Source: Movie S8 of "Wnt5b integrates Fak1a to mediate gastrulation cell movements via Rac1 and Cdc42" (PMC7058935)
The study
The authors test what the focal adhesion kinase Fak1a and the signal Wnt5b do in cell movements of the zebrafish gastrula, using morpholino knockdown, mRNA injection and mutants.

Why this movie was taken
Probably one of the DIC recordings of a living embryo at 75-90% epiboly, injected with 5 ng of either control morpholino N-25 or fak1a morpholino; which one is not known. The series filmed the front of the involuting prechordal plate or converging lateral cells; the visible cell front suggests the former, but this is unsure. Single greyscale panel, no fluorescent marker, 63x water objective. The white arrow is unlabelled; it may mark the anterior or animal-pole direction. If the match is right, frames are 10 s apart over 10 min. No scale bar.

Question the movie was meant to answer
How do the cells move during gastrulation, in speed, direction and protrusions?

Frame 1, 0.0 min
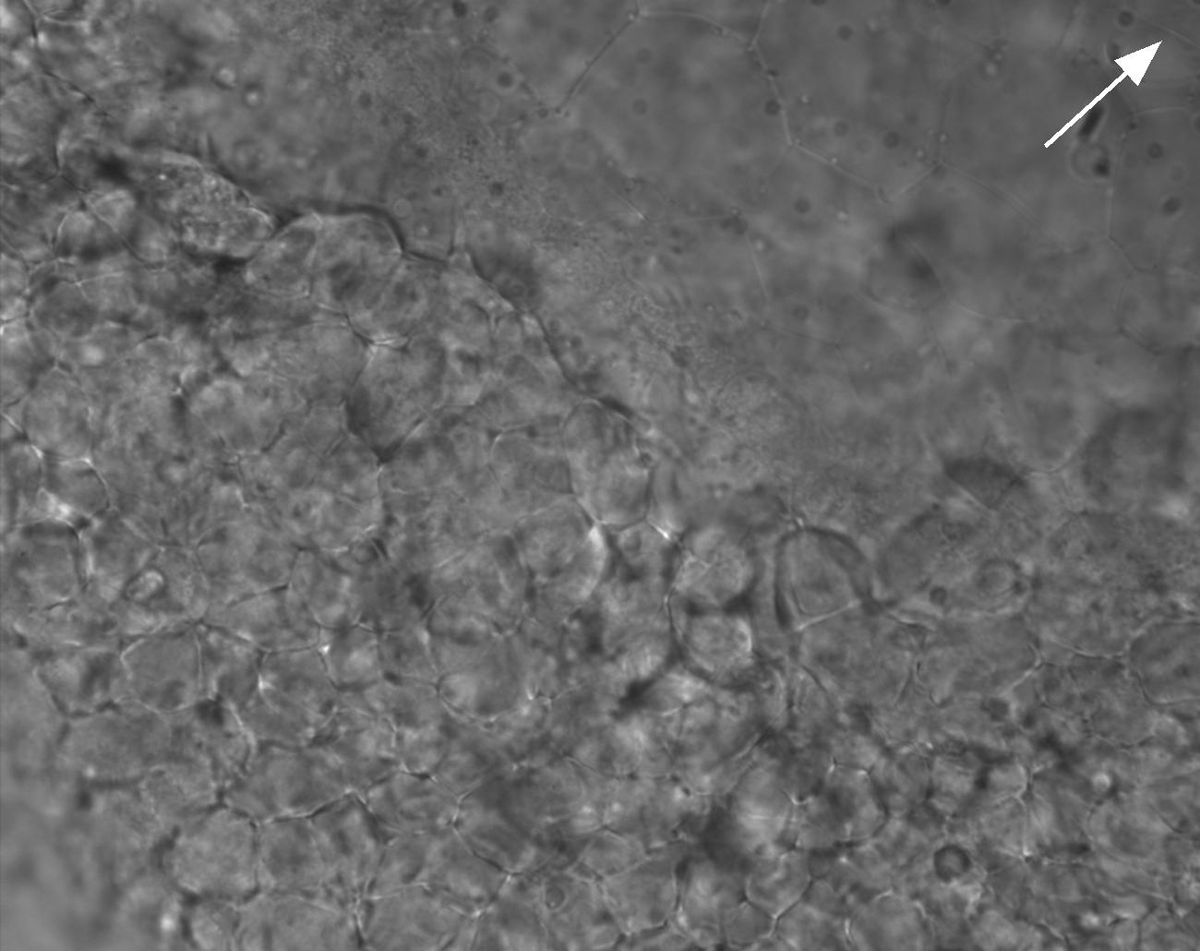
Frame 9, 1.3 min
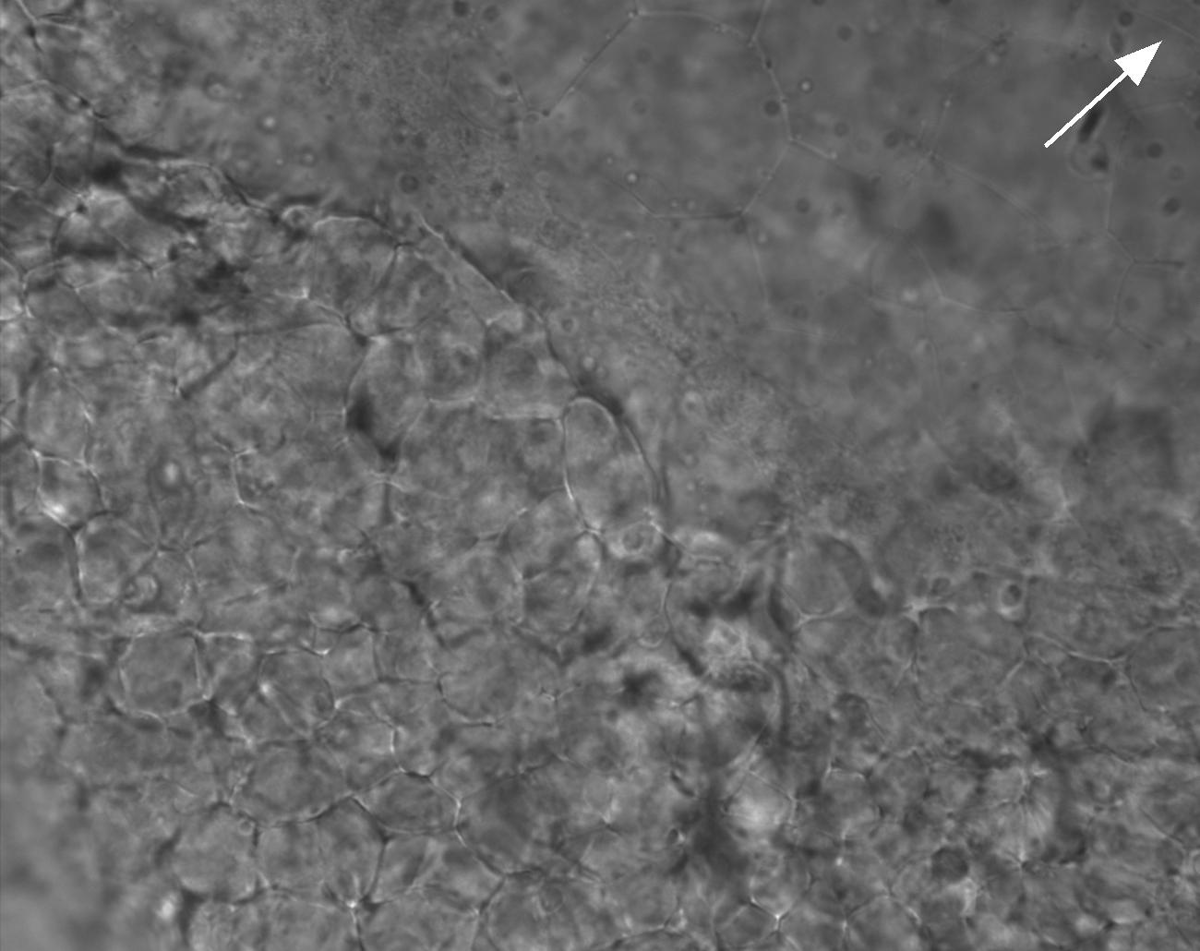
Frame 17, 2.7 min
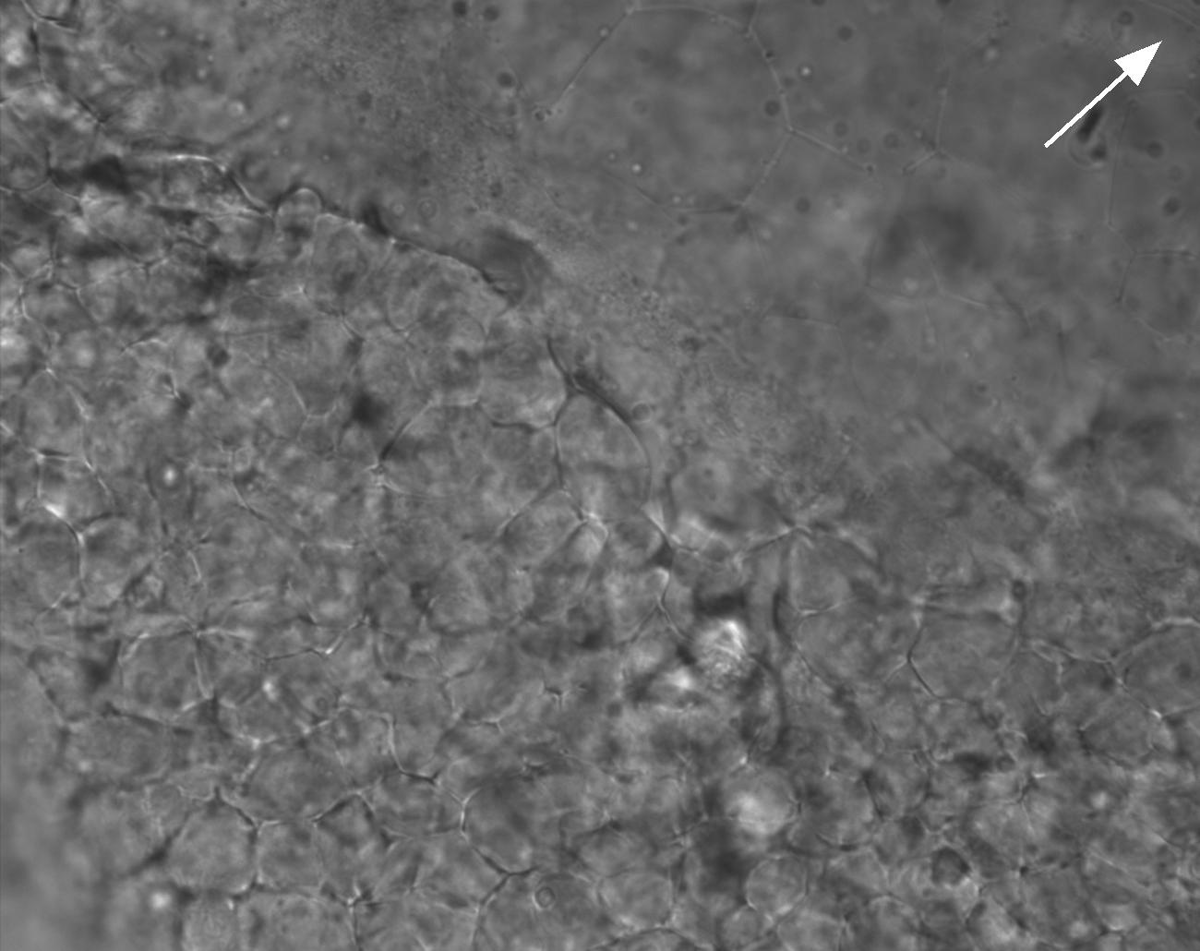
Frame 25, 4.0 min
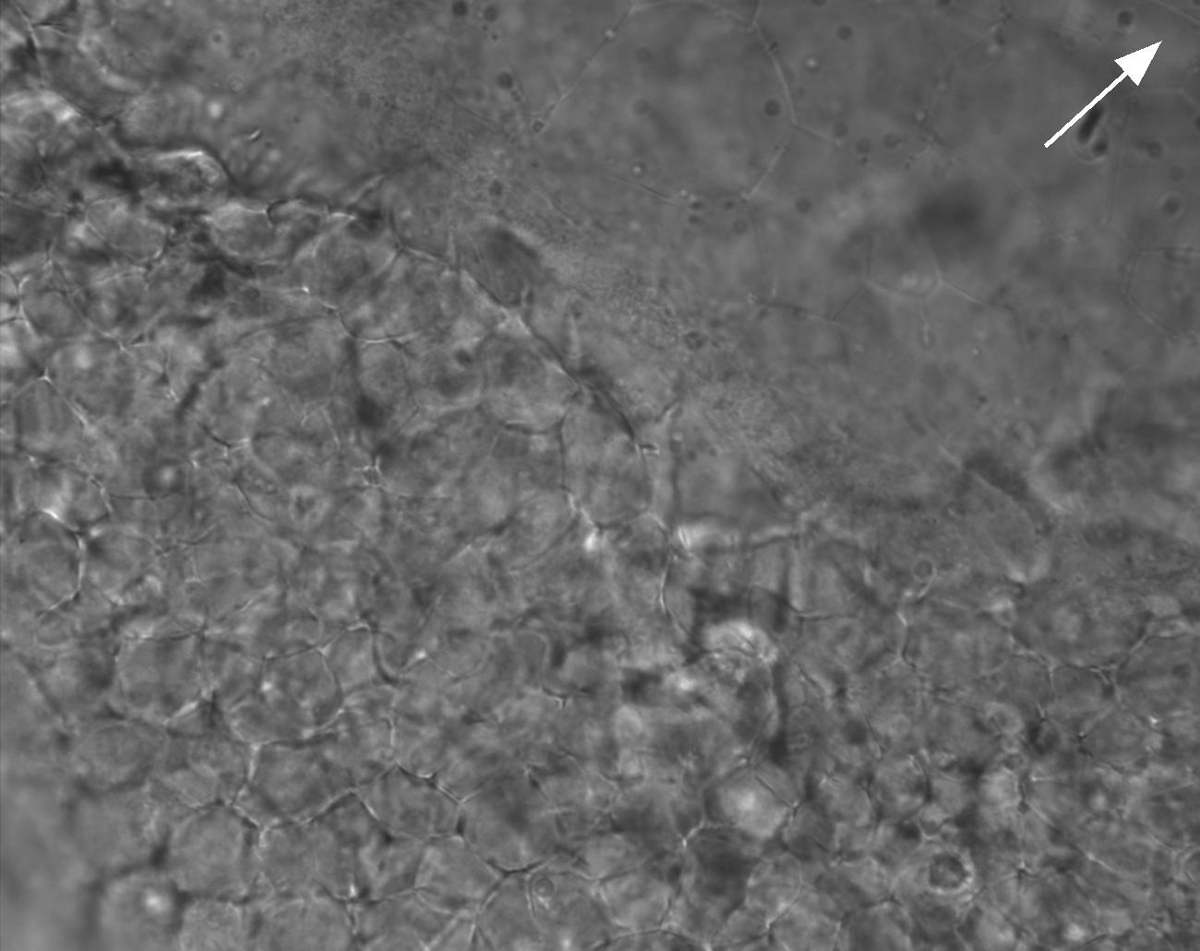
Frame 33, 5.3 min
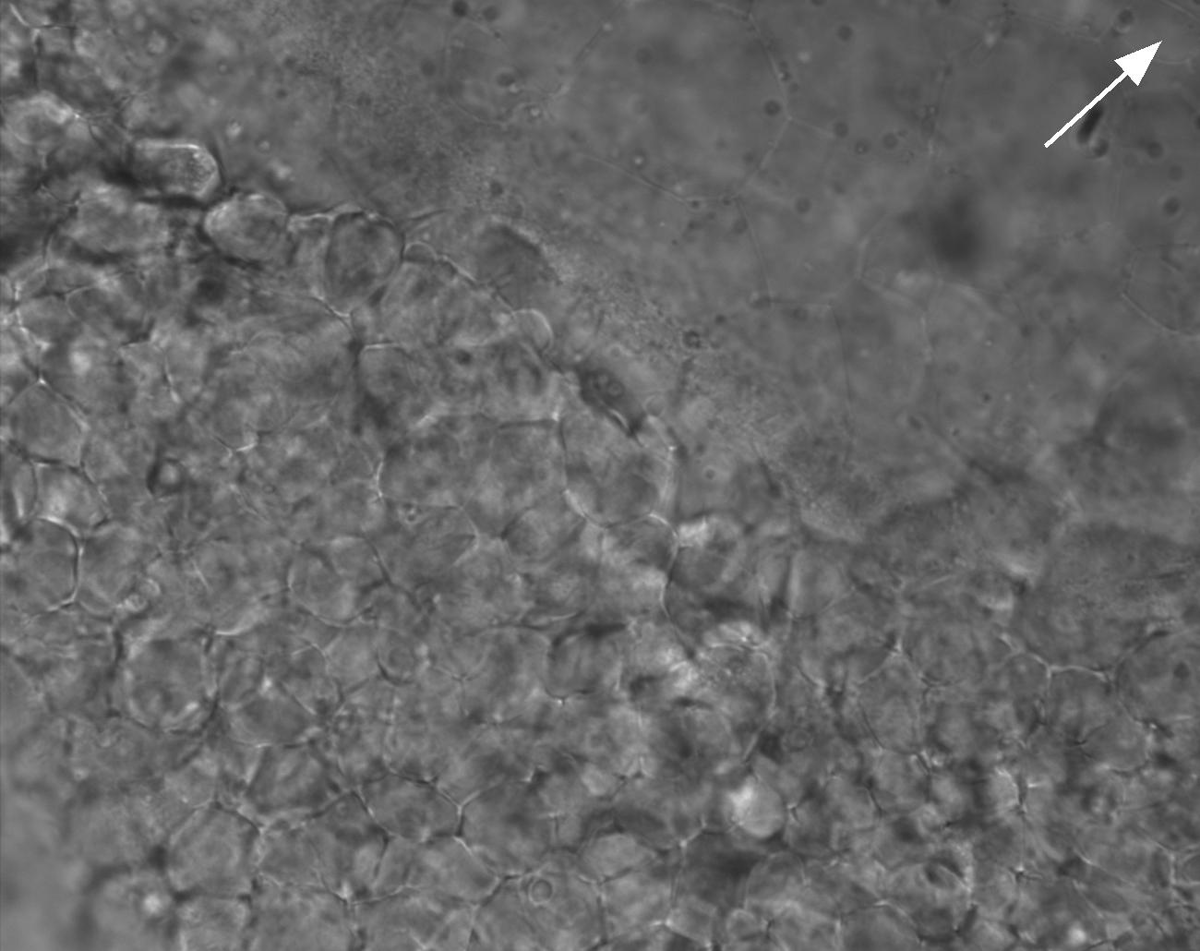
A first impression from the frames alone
The roof and floor slide together past a deep-cell sheet that stands still. Seen: enveloping-layer vertices and yolk granules drift almost the same distance and direction (about half a deep-cell diameter in 10 min, oblique to the arrow), while the front border and deep junctions far behind it hold their places. Known: in gastrulae, deep cells crawl between overlying tissue and the yolk syncytial layer, and each can drag on the other. Inference: the deep cells are mechanically uncoupled from both surfaces, or crawl against a moving bed at just the speed that leaves them still in the field. The second reading would turn an apparent arrest into active movement relative to the substrate. A whole-embryo roll is a third reading, but it requires the deep cells to be moving opposite to the roll.

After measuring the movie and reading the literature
Outer skin and grains drift past stalled cells
In one fish embryo identified as lacking the adhesion enzyme Fak1a, the thin outer skin and grains attributed to the yolk surface each drift about 40 pixels in ten minutes while most of the deep-cell sheet stays almost still; in the one control the skin drifts about as far along the arrow, so what differs is that the sheet stops advancing.

First, what could not be tested. Nothing in the field is fixed to the embryo, there is one morphant and one control prechordal recording, and no contact or adhesion was measured. The cause is therefore open.

What is seen is clear. At the front of the prechordal plate lie the thin enveloping layer (EVL), the deep cells, and a granular surface that looks like yolk cytoplasm. Over ten minutes the EVL moved 41 px upward (41 of 60 patches passed the return check) and the granules 36 px (13 of 14), while the deep-sheet core moved 2 px (63 of 64). Single vertices and a distinct granule agree. The change is abrupt at the front, and dust, sharpness and the steady granule band argue against focus drift.

Several measurements narrow this. Lower-right (35 of 35 patches) and left-edge deep cells slip backwards by about 17 px, and one cap cell at the front moves forward by about 40 px. Two of three front-junction tracks failed. Roof and floor reach similar totals by different courses: halfway, the granules had risen 9 px and the EVL 19 px. 'Slide together' holds for the net displacement only.

The last frame matches the fak1a-morphant prechordal panel of Figure 5a, which identifies the mislabelled movie. In the control the EVL drifts 36-40 px along the arrow, against 20-33 px here, but the deep sheet travels 114-132 px. Slip between layers is thus present in the control too, and larger. What differs is the sheet: its advance is lost and its motion relative to the EVL changes sign, from about +74 to +96 px to about -18 to -31 px.

My reading is the arrest already reported, against a background drift. If that drift is a roll, the deep cells retreat in the embryo's own frame; if it is a flow, they are held. Jitter shared between layers did not decide. Uncoupling is possible but untested; crawling at a matched speed would mean crawling away from the anterior.

The paper plots near-stationary front cells in image coordinates and reports separated EVL and deep-cell margins in fixed morphants; I found no account of EVL or yolk drift. Cofilin 1 knockdown gives a related separation at the margin. What remains new is the live relative motion, from one embryo per condition. Its use is a caution: migration rates in this assay need a reference on the EVL or yolk.

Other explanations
1. Fak1a loss uncouples the sheet mechanically from both surfaces (about 15%). For: velocity step in 1 of 1 morphant; the paper reports a wider EVL-to-deep-cell margin gap in fixed morphants. Against: the control slips more (+74 to +96 px); no adhesion measured.
2. Deep cells crawl against a moving bed at matching speed (about 7%). For: real relative motion; protrusions at the front. Against: they would crawl away from the arrow, and a match of speeds is a coincidence; not tested by protrusion direction.
3. Focus drift, dust or tracking error (about 3%). Against: discrete objects tracked, steady granule band, and the same tracker finds 114-132 px in the control sheet. For: 19 of 60 EVL patches failed the return check, and window correlations scatter.
Sub-reading, not an extra share: a whole-embryo roll with deep cells retreating. For: EVL and granules share net displacement. Against: EVL and deep core share no frame jitter (r -0.05, 0.12), although deep core and lower-right cells do in y (0.56). Undecided.
Caveat: layers were measured side by side, not at one x,y; granules are assigned to the yolk by appearance.

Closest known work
Nearest: PMC7058935 (source; opened). Same: arrested prechordal migration, and EVL and deep cells out of step in morphants. Differs: fixed margins or deep-cell tracks only. Left as new: live displacement of EVL and granules relative to the deep sheet, with the sign of deep-minus-EVL motion opposite in one morphant and one control.
PMC3008747 (cofilin 1; opened). Same: EVL ahead of deep cells, contacts partly lost. Differs: other gene, epiboly margin; passages read show no joint roof-and-floor slide past a still prechordal sheet.
PMC4339552 (Sin1; opened, no search word matched; abstract). Same: slower prechordal cells. Differs: no layer slip in the abstract.
PMC12912265 (Camsap2a; not opened, abstract): yolk actomyosin flow pulls the blastoderm.
Work on friction between prechordal plate and ectoderm is recalled only, was not returned by checks or 37, and is not used.

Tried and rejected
Raw correlation over the EVL was pulled towards zero by fixed dust, so the temporal median was subtracted. Granule correlation at long lags gave weak, scattered peaks. The first front profile used the wrong strip and is superseded by a check. A check returned a picture but no numbers. Front junctions j1 and j2 and granule b failed the return check. Jitter correlation could not decide for or against a roll. The first version of this report gave the along-arrow EVL drift as 25-33 px and its angle as 40-50 degrees; the results give 20-33 px and 38-40 degrees.

